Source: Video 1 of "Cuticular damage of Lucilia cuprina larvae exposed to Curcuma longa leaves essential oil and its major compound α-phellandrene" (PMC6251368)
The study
The authors test the essential oil of Curcuma longa leaves, and its major compound α-phellandrene, as candidate insecticides on third-instar larvae (L3) of the Australian blowfly Lucilia cuprina. Groups of 20 larvae are put in glass vials on filter paper (12.56 cm²) impregnated with 0.2 mL of solution in ethanol.

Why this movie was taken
To record the appearance and motility of larvae after contact with the oil, next to solvent controls. Stereomicroscope view in natural colour, no marker. Four panels: a (top left) ethanol control, 6 h after exposure; b (top right) ethanol control, 24 h; c (bottom left) 1.59 µL/cm² essential oil, 6 h; d (bottom right) same dose, 24 h. Each panel is a separate clip. Frame interval and scale are not given. The panels carry only letters; Video 2 has the same layout with α-phellandrene (1.47 µL/cm²), so the treatment is taken from the caption.

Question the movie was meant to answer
Do treated and control larvae differ in body colour, size or movement at 6 h and 24 h?

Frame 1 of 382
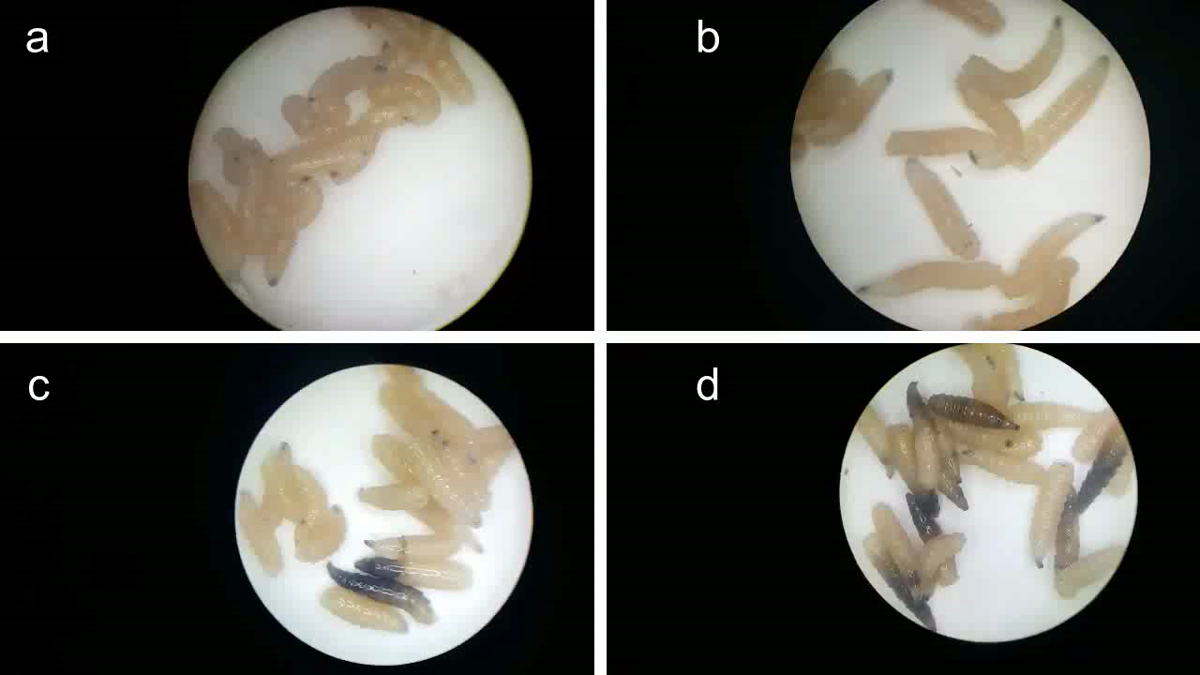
These are third-instar blowfly maggots, soft tubes of thin, pale cuticle. Their body-wall muscles squeeze a fluid-filled cavity, and in fly larvae generally, motor circuits in the fused central nervous system send waves of contraction along the segments. The tapered head end carries the dark mouth hooks used to grip and pull; the blunt tail bears the main spiracles. Essential oil could enter through the cuticle, spiracles or mouth, and the experiment asks whether it disrupts movement and body condition.

Control larvae look intact: at 6 h they curl over one another in a cluster, and at 24 h several stretch out slender heads with the dark mouthparts at the tip, postures that suggest working muscle tone. Among the treated larvae at 6 h, one has blackened along most of its body, another is black over only about its front third, with a sharp border to a pale rear, and a third carries a single dark band near the head; the others are pale. At 24 h more are dark, several of them darkest toward the tapered head end. The response therefore varies between individuals and along the body. Most darkened bodies keep a tapered, segmented larval form rather than the smooth barrel of a puparium, which argues against normal pupariation, though one plump brown individual is less clear. Melanin made by phenoloxidase after tissue damage is a probable cause, though post-mortem darkening is possible. One frame cannot show who is moving or alive.

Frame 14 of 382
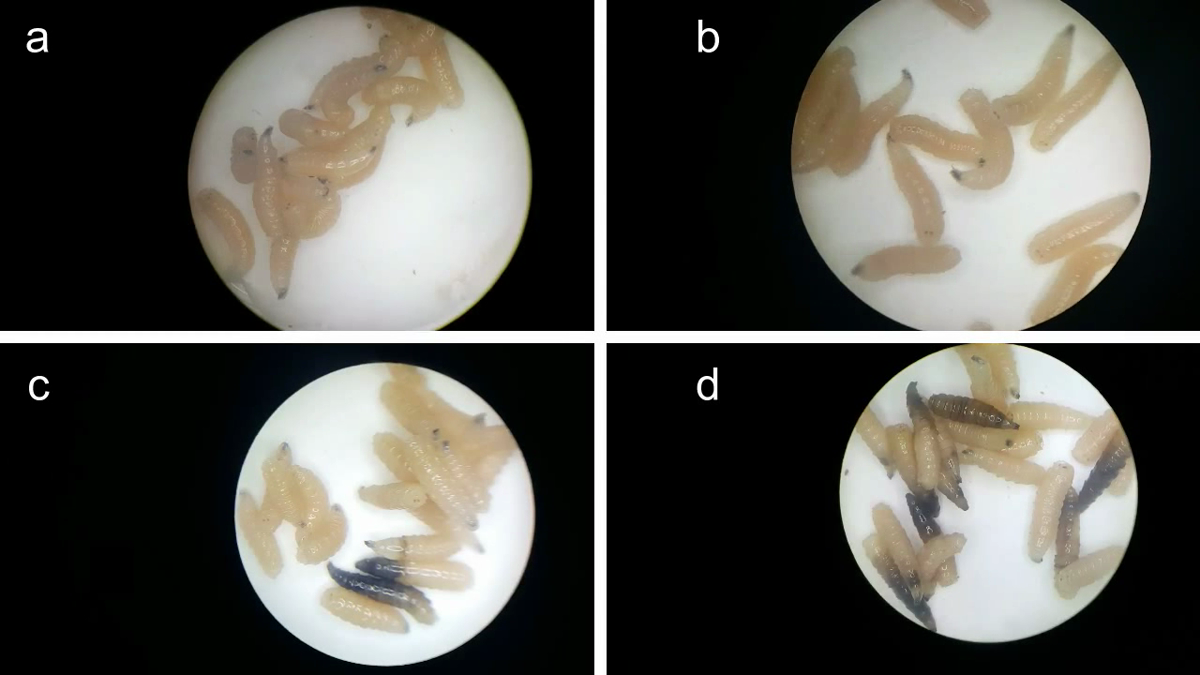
The control larvae are crawling and probing, which shows that their motor circuits and body-wall muscles still work at both 6 h and 24 h. At 24 h, one larva swings its head end down and curls it into a hook around a neighbour. Another draws its stretched body into a short, thick one as longitudinal muscles shorten it, and a third thins its head end forward, then pulls it back. The 6 h controls shift within their cluster and redirect their heads.

The treated larvae do far less, but some pale ones are not still. At 24 h, a pale larva lying beside a narrow, darkened neighbour turns its dark mouthparts and begins to draw them in, shortening its front end; another pale larva at the edge slowly shifts its translucent front end. At 6 h, a pale larva at the edge lifts its dark-tipped front end clear of its neighbours. The blackened bodies and most pale ones hold their postures. The oil has therefore left some pale larvae able to work their front segments, while none travels. Partial paralysis would fit. Terpenoids from essential oils act on insect targets such as octopamine receptors and probably GABA receptors (PMC5943938), but this movie cannot identify the target.

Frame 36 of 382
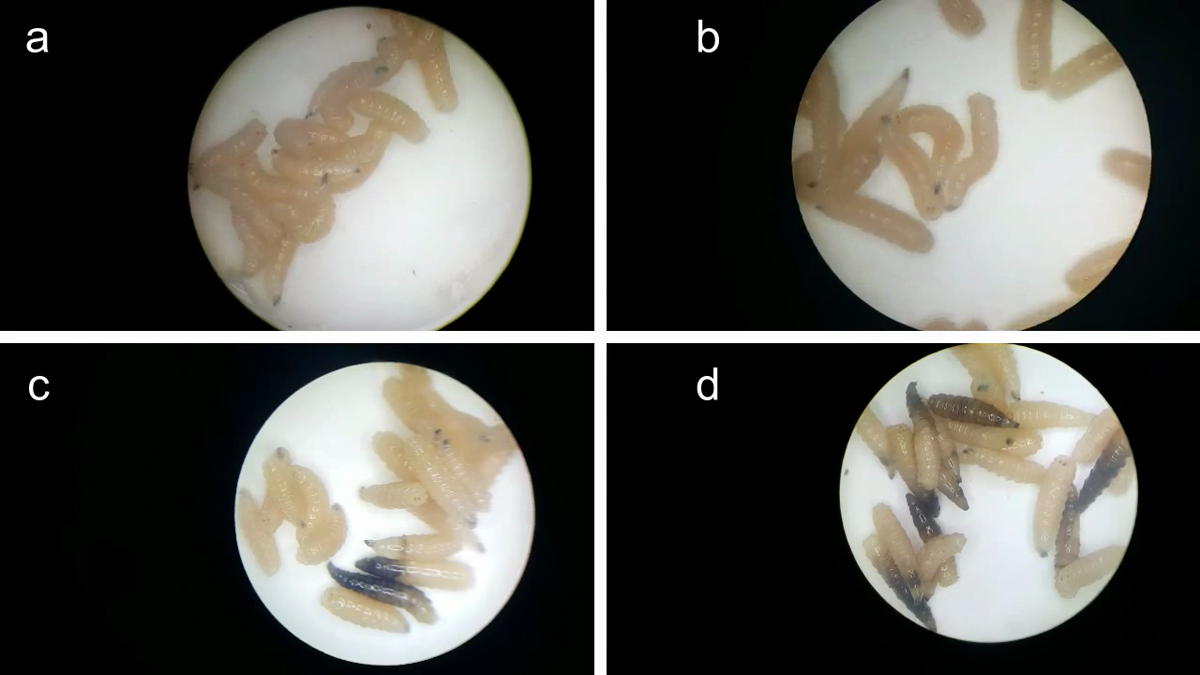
The 24 h controls now steer as well as crawl, so sensing, turning and forward drive still work together after a day on solvent. One larva that lay apart swings its head end around toward the clustered larvae, draws up into a short, bent body, then stretches forward until its head is against them. In *Drosophila* larvae, such turns come from one-sided contraction of some front segments, followed by tail-to-head waves for crawling (PMC3156121); a similar sequence is probable here. Nearby, one larva arches its whole body while the one curled beside it uncurls, reaches out and curls again.

At 6 h, a larva at the edge joins the cluster and heads push in among bodies. Blowfly maggots gather on marks left by other larvae (PMC5809460), which could explain this, though chance encounters are possible.

Some pale treated larvae keep moving only their head ends. At 24 h, the larva beside the narrow, darkened neighbour withdraws its mouthparts completely, then pushes them out again, and the edge larva swings its mouthparts toward a dark brown neighbour. At 6 h, the edge larva sweeps its raised front end outward and then lays it back over a neighbour. Withdrawal followed by renewed extension needs working muscle and body pressure, so these larvae are neither dead nor fully paralysed, but none crawls. The blackened bodies stay still, and the darkening has not visibly spread.

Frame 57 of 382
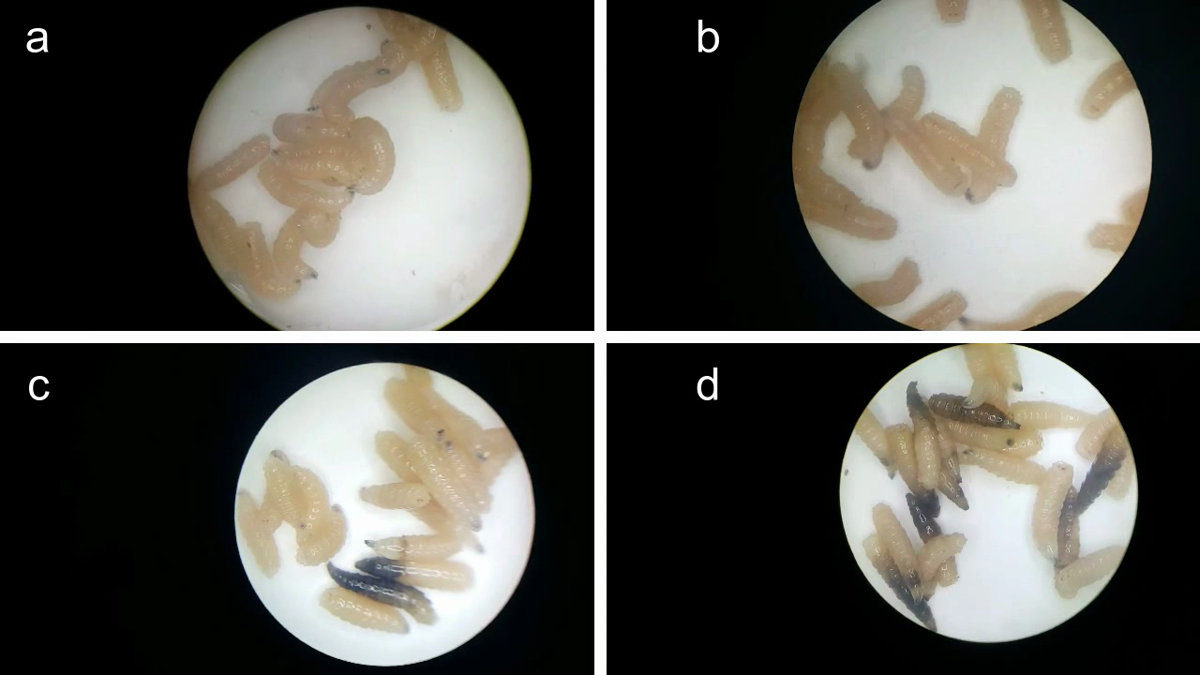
The pale treated larvae search with their head ends while their bodies stay put. At 24 h, the larva at the edge slides its translucent front end over a dark brown neighbour, which keeps its posture. The pale larva beside the narrow, darkened one curves its whole body toward it until its mouthparts touch. At 6 h, the edge larva sweeps its dark tip across the neighbour beneath it. These slow, directed movements fit active one-sided contraction better than slippage, yet none becomes crawling. Partial block by the oil, or a lower dose reaching these individuals, could explain why they keep this much function when others do not move.

The 24 h controls use their fluid-filled bodies at full range: two thin out and reach across each other, then pull back into short, thick forms, as fluid at nearly constant volume would require. At 6 h, a control reaches outward, then curls into a C with its head back against the cluster.

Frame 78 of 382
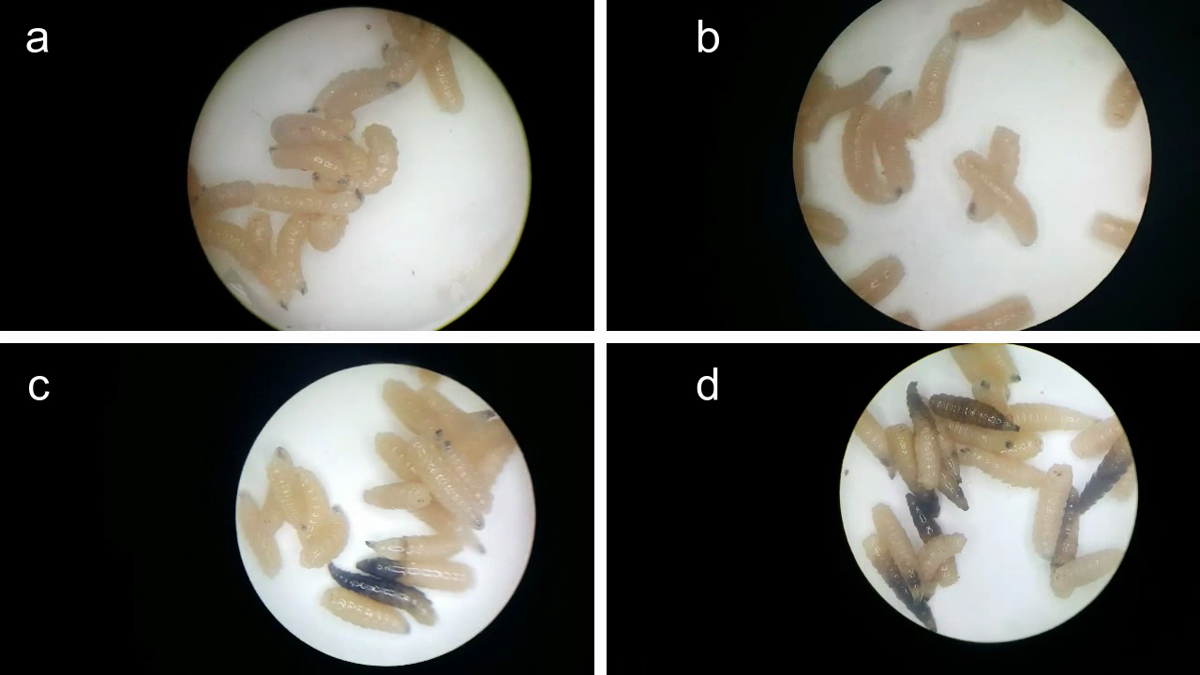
The pale larva treated for 24 h now pulls its translucent front end back off the dark brown neighbour, drawing the mouthparts toward its own body. Reach followed by withdrawal fits active muscle better than passive slippage, so some motor output survives the oil. The pale larva beside the narrow, darkened neighbour also straightens from its curve. At 6 h, the pale edge larva lifts its dark-tipped front end clear of its neighbours a second time. In all three the trunk makes no headway, so they may have lost the coordinated wave needed to crawl, or the force to drive it. The blackened larvae at both times show no clear movement.

The 24 h controls run repeated cycles: two crossed larvae thin their heads forward, shorten, extend again, and one then retracts. Their group splits as neighbours crawl away and curl beside other larvae, so contact is temporary here, which weakens the case for steady contact-seeking. At 6 h, a larva on the outer side of the mound straightens with its head in among the others, and an edge larva, its own head out of view, shortens and swings its blunt rear down behind it.

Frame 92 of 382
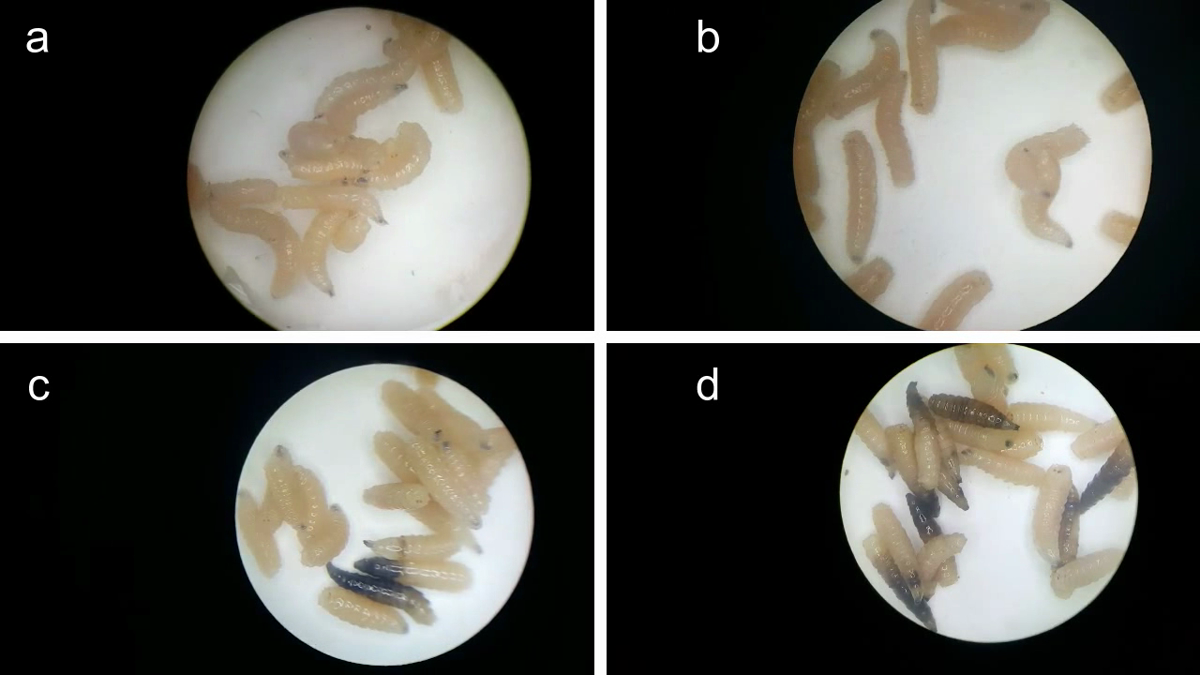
The 24 h controls complete the propulsive half of crawling. One of two larvae that lay curled side by side straightens within a few frames and thrusts out a thin head. Its head end then holds its place as the rear is drawn clear of its neighbour. The mouth hooks probably anchor the front while longitudinal muscles shorten the body behind it; the hooks' grip itself is not resolved. The crossed pair instead coil tightly, one folding around the other while a narrow head reaches out and bends, so some contacts persist as others break.

At 6 h, controls keep redirecting their heads and shifting within the cluster, still with strong bending.

In the treated groups, the pale edge larva at 24 h folds its mouthparts further back over its own body, and the edge larva at 6 h lowers its raised front end onto its neighbour again. Both movements continue earlier sweeps, so they are probably active, but neither larva gains ground. Movement of the front end without propulsion still fits partial impairment, and cannot separate failed motor coordination from weak muscle.

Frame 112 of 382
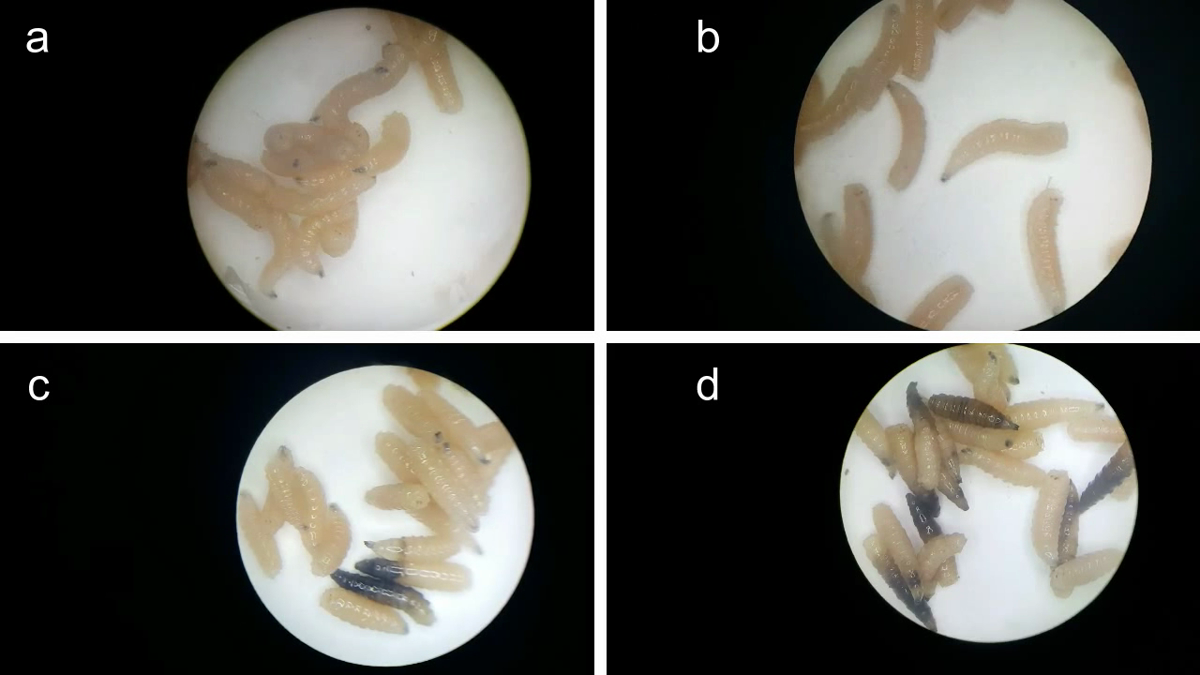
The crossed pair of 24 h controls uncoils and separates, so even that lasting contact was temporary. One larva straightens and crawls away, carrying its tail clear of its partner; it then bends into an S and straightens again. The other hooks its head, straightens, then bends it again while its rear, once it has swung free, makes little headway. Propulsion and head-searching are thus used separately here, probably by shifting between whole-body contraction waves and one-sided contraction of the front segments. At 6 h, controls pack more tightly, and one coiled larva opens out.

In the 24 h treated group, another pale larva now pushes out its front end and exposes dark mouthparts, while the edge larva stretches a thin front end back toward the edge. Residual motor activity is therefore spread over several pale larvae, though propulsion remains absent. At 6 h, the edge larva reaches its dark tip along its neighbour. A C-shaped pale larva there begins to straighten, and its blunt rear pushes the tip of a blackened larva aside; that tip moves only where it is pressed, so it gives no evidence that the blackened larva can move.

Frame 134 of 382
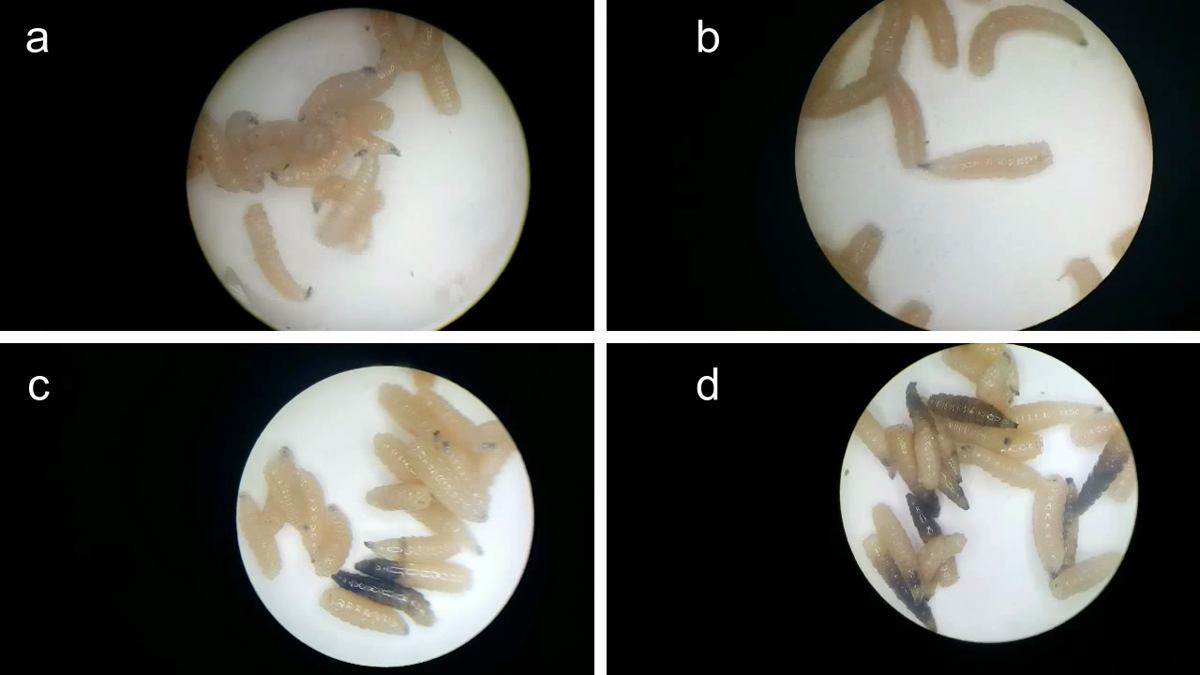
The control larvae are leaving contacts as readily as they make them, so solvent exposure spares both propulsion and the switch from resting to crawling. At 6 h, one larva stretches its head outward, draws its body clear of the tight cluster and lies free beside it. At 24 h, one larva crawls out of view while another enters from the edge.

Between them, a larva reaches straight to a neighbour's flank, bends into an arch with its head hooked, then straightens until its mouthparts meet that neighbour's rear. Its tail shifts little, so this is mainly searching, probably by one-sided contraction of the front segments alternating with extension.

Several pale treated larvae also search, but more slowly. At 6 h, the edge larva turns its dark tip sideways over its neighbour, and in the cluster opposite another pale larva pushes its mouthparts into view. At 24 h, the larva beside the narrow, darkened neighbour thrusts its mouthparts forward until they reach another pale larva; its trunk shifts aside and uncovers the neighbour's black head tip. None of them crawls, and the darkening does not visibly spread.

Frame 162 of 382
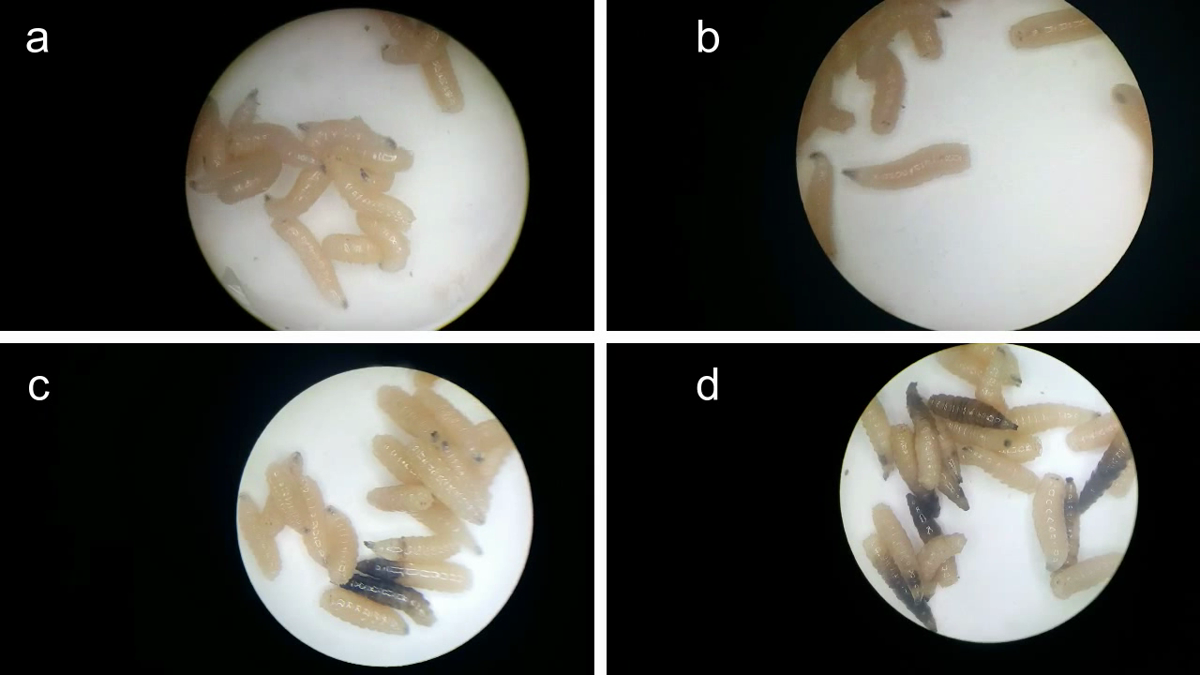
The 24 h controls now show complete crawling cycles. The larva that had its mouthparts at a neighbour's rear first shortens its front, then swings its head past that neighbour. Its head holds nearly still while its tail draws up behind; then the head reaches forward again and the tail follows, leaving the contact behind. This order fits tail-to-head waves of muscle contraction, with hook-anchoring still inferred. Nearby, an arched larva straightens and crawls headfirst partly out of view, while one entering from the edge hooks its head toward the first crawler.

At 6 h, the larva that had left the cluster shortens, stretches and ends against its edge, while the tight mound loosens and several bodies uncoil. Contact therefore re-forms as well as breaks.

In the 6 h treated group, the C-shaped pale larva finishes straightening, and its rear slides over the tip of a blackened neighbour. This completes a slow uncurling, so residual muscle activity or body pressure is more likely than passive sliding. At 24 h, the pale larva beside the narrow, darkened neighbour draws its mouthparts back in, and pale larvae at the edge swing their front ends outward. Neither treated group crawls, and darkening does not visibly spread.

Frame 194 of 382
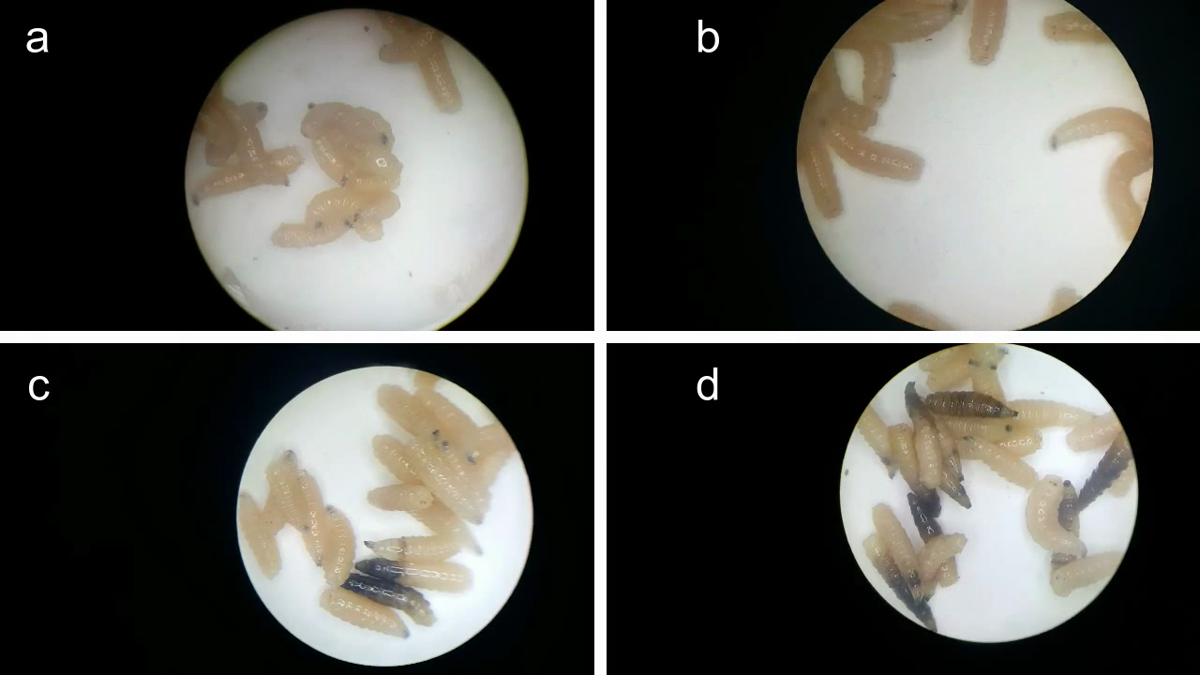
A larva treated for 24 h now makes its strongest bend so far. The pale larva lying almost straight beside the narrow, darkened neighbour progressively curls into a C across it. Such a bend probably needs sustained longitudinal muscle shortening along one side, so this larva retains considerable force. Its tail stays beside the same spot and it makes no crawling cycle, which shifts suspicion, for this individual, from weak muscle toward poor coordination or drive. Pale larvae at the edge also shift, bringing several sets of mouthparts together, and the plump brown larva below them tilts as they move, so it was probably pushed. The narrow, darkened neighbour shows no clear bending of its own, and the 6 h treated larvae barely change.

At 24 h, the crawling control and an edge larva bring their heads together, then push them in among neighbours, leaving blunt tails outward. Feeding maggots often pack this way, but no food is visible, so contact-seeking or chance remains possible. Another control enters, arches and reaches its head outward. At 6 h, one larva curls back into the central cluster while another reaches across to the edge group, so clusters exchange members.

